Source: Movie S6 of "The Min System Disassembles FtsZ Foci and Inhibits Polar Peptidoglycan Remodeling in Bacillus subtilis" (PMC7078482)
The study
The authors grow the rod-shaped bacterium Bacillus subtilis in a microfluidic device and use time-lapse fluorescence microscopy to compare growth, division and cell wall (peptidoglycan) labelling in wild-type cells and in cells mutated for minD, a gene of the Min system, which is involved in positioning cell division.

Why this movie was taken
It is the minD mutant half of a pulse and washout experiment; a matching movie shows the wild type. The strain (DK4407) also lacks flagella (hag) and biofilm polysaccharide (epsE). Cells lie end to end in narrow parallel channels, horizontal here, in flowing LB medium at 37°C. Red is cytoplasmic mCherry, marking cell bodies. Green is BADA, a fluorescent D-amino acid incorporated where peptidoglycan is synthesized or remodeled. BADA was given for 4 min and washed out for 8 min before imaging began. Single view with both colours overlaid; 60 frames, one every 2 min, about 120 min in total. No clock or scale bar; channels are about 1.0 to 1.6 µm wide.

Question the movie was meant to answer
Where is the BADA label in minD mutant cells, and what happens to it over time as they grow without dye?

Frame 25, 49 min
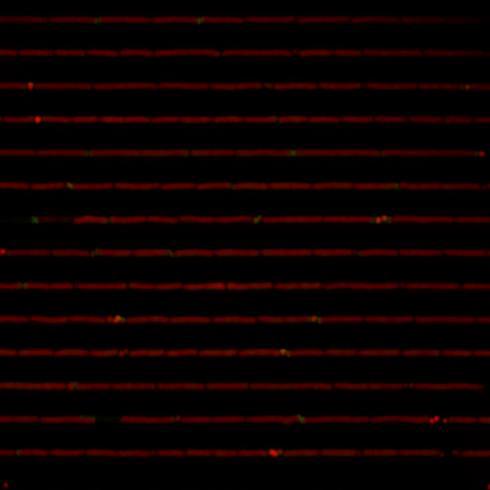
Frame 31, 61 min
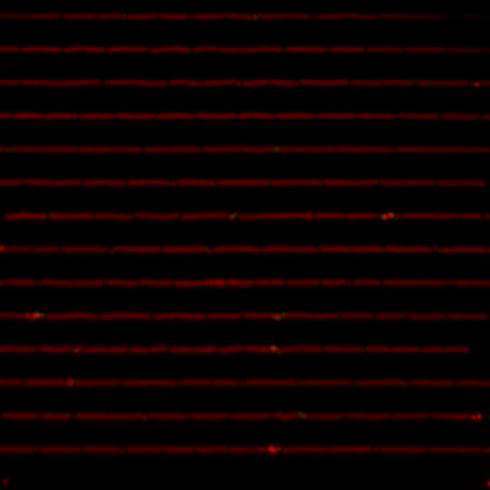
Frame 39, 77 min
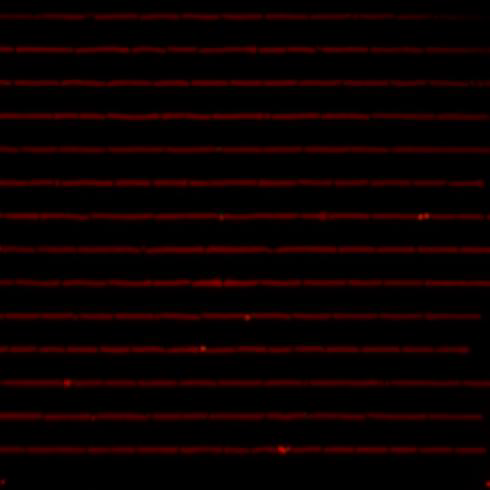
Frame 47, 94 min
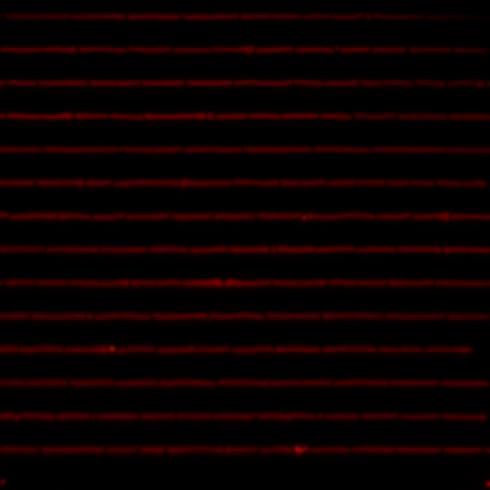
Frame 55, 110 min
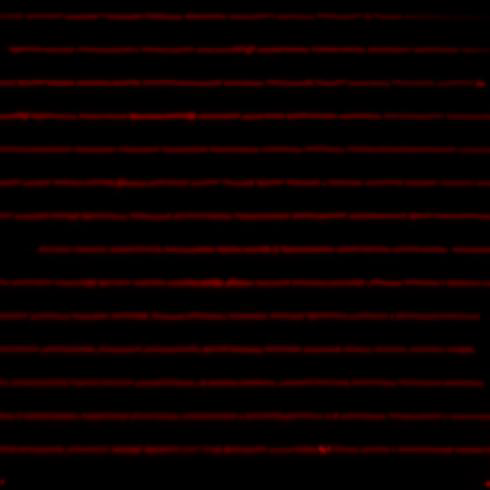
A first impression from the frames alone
Some minicells keep pulse label after rod poles have lost it. Frames: by about 57 to 61 min most rod poles are specks, while a few tiny mCherry-rich bodies still have clear BADA edges. The last one is visible until it nears the edge of view at about 106 to 108 min. Minicells and poles share the same illumination, so bleaching alone does not readily explain the difference. Inference: a minicell wall may be metabolically frozen because it lacks a chromosome, precursors or active division machinery, so loss at rod poles would be an active process. Easily followed minicells are a biased sample.

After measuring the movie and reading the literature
Minicells keep wall dye longer than rod poles
In this Bacillus mutant, the few tiny minicells that could be followed kept a pulse of cell-wall dye visible longer than similarly bright ends of growing rods, as the authors already report, though changes in minicell shape may explain part of it.

A short BADA pulse marks wall made or remodelled during the pulse; how long the mark lasts reports how stable that wall is. The first reader saw that late in the minD movie a few small, mCherry-rich bodies still carry green. They do. Green spots fall from 16 at frame 31 to 4 at frame 43 and 1 at frame 49, with 8, 2 and 1 of these beside red-rich bodies. The named bodies in chains 7, 10 and 11 are present, and the last leaves the view at frame 53.

Dim green is clipped in this display, which exaggerates persistence, so I compared objects from similar brightness at frame 17. Six of six minicells lost green more slowly than the median of eight rod poles, and five of six more slowly than the slowest pole: 0.022 against 0.049 per min, p=0.0013. The gap survives restoring the offset, a box mean, and dropping doubtful tracks or the paired minicells. Red spill is too small to explain it.

One test went against a simple reading. The same minicells became redder over the interval, and dividing by red removes the offset-corrected gap (p=0.95). If the reddening is rounding, tilt or focus, part or all of the apparent retention is geometry. If it is mCherry building up in bodies that do not grow, the correction is wrong. The movie cannot say which. Before frame 17 the groups also fade alike (p=0.81); some bodies only become distinct around then, so they may still have been rod poles, which I infer.

The paper already contains the result. It states that polar staining 'persisted primarily in minicells' and that mother cells lose stain faster than minicells, and plots this (Fig 7B,C,E; Fig S3). Old minicells barely take up BADA in 20 minutes (Fig 8), which supports an inert wall independently of this movie. New minicells do redistribute label (Fig S4), so they are not frozen from birth. The small matched-pole comparison is all that is added.

Untested here are the causes the reader proposed: missing chromosome, precursors or division machinery, and enzyme-driven loss at poles. The lysed-rod control was too brief. Wild-type spots also fade late, so late retention is not special to minicells. The nearest other paper opened concerns how minicells form, and the passages read do not report label retention. The observation is real; its explanation is mostly the authors' own, and it scores low for novelty.

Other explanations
1) Rounding, tilting or better focus raises minicell green along with red: cannot be excluded, since red correction removes the offset-corrected gap. Against: the box mean, less sensitive to compaction, still differs (p=0.0047), and Fig 8 shows old minicells inert to labelling. About 0.25 as the main cause.
2) Brighter start plus display cutoff: the cutoff is real, but minicells did not start brighter (56 vs 66) and offset correction keeps the gap; about 0.05.
3) mCherry spill into green: about 3 units, too small; 0.02 or less.
4) Bleaching: shared illumination cannot create the difference; it may be part of the remaining minicell loss.
5) Polar loss through dilution or spreading of the wall rather than enzymes: not excluded. One labelled pole in chain 7 beside a lysing rod fell from 82 to 46 over frames 17-25, mostly before lysis, so it does not decide.

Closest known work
PMC7078482 (opened): same strain, movie and main result, with a proposed transient then lost remodelling; it compares minicells with whole mother cells. What is left as new is only a small comparison with brightness-matched poles.
PMC2844427 (opened, passages): divisome that is not disassembled in min mutants makes up to four minicells in a row in B. subtilis; the passages read do not report pulse-label retention or wall turnover in minicells.
PMC6147132 (found in search, not opened): E. coli minicells as disposal of damaged proteins; different cargo and species. Five searches gave nothing closer.

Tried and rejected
First tracker lost fast-moving spots and was replaced; remaining failed tracks were excluded. Early windows (frames 1-17, 9-17) gave no difference. Normalising to mCherry removed the offset-corrected difference. Lysed shells in chains 7 and 13 faded or cleared too soon for a rate. Sidewall was not used as reference because growth dilutes it. BADA-poor minicells could not be followed for decay; the chain 13 cluster served only as a spill control.

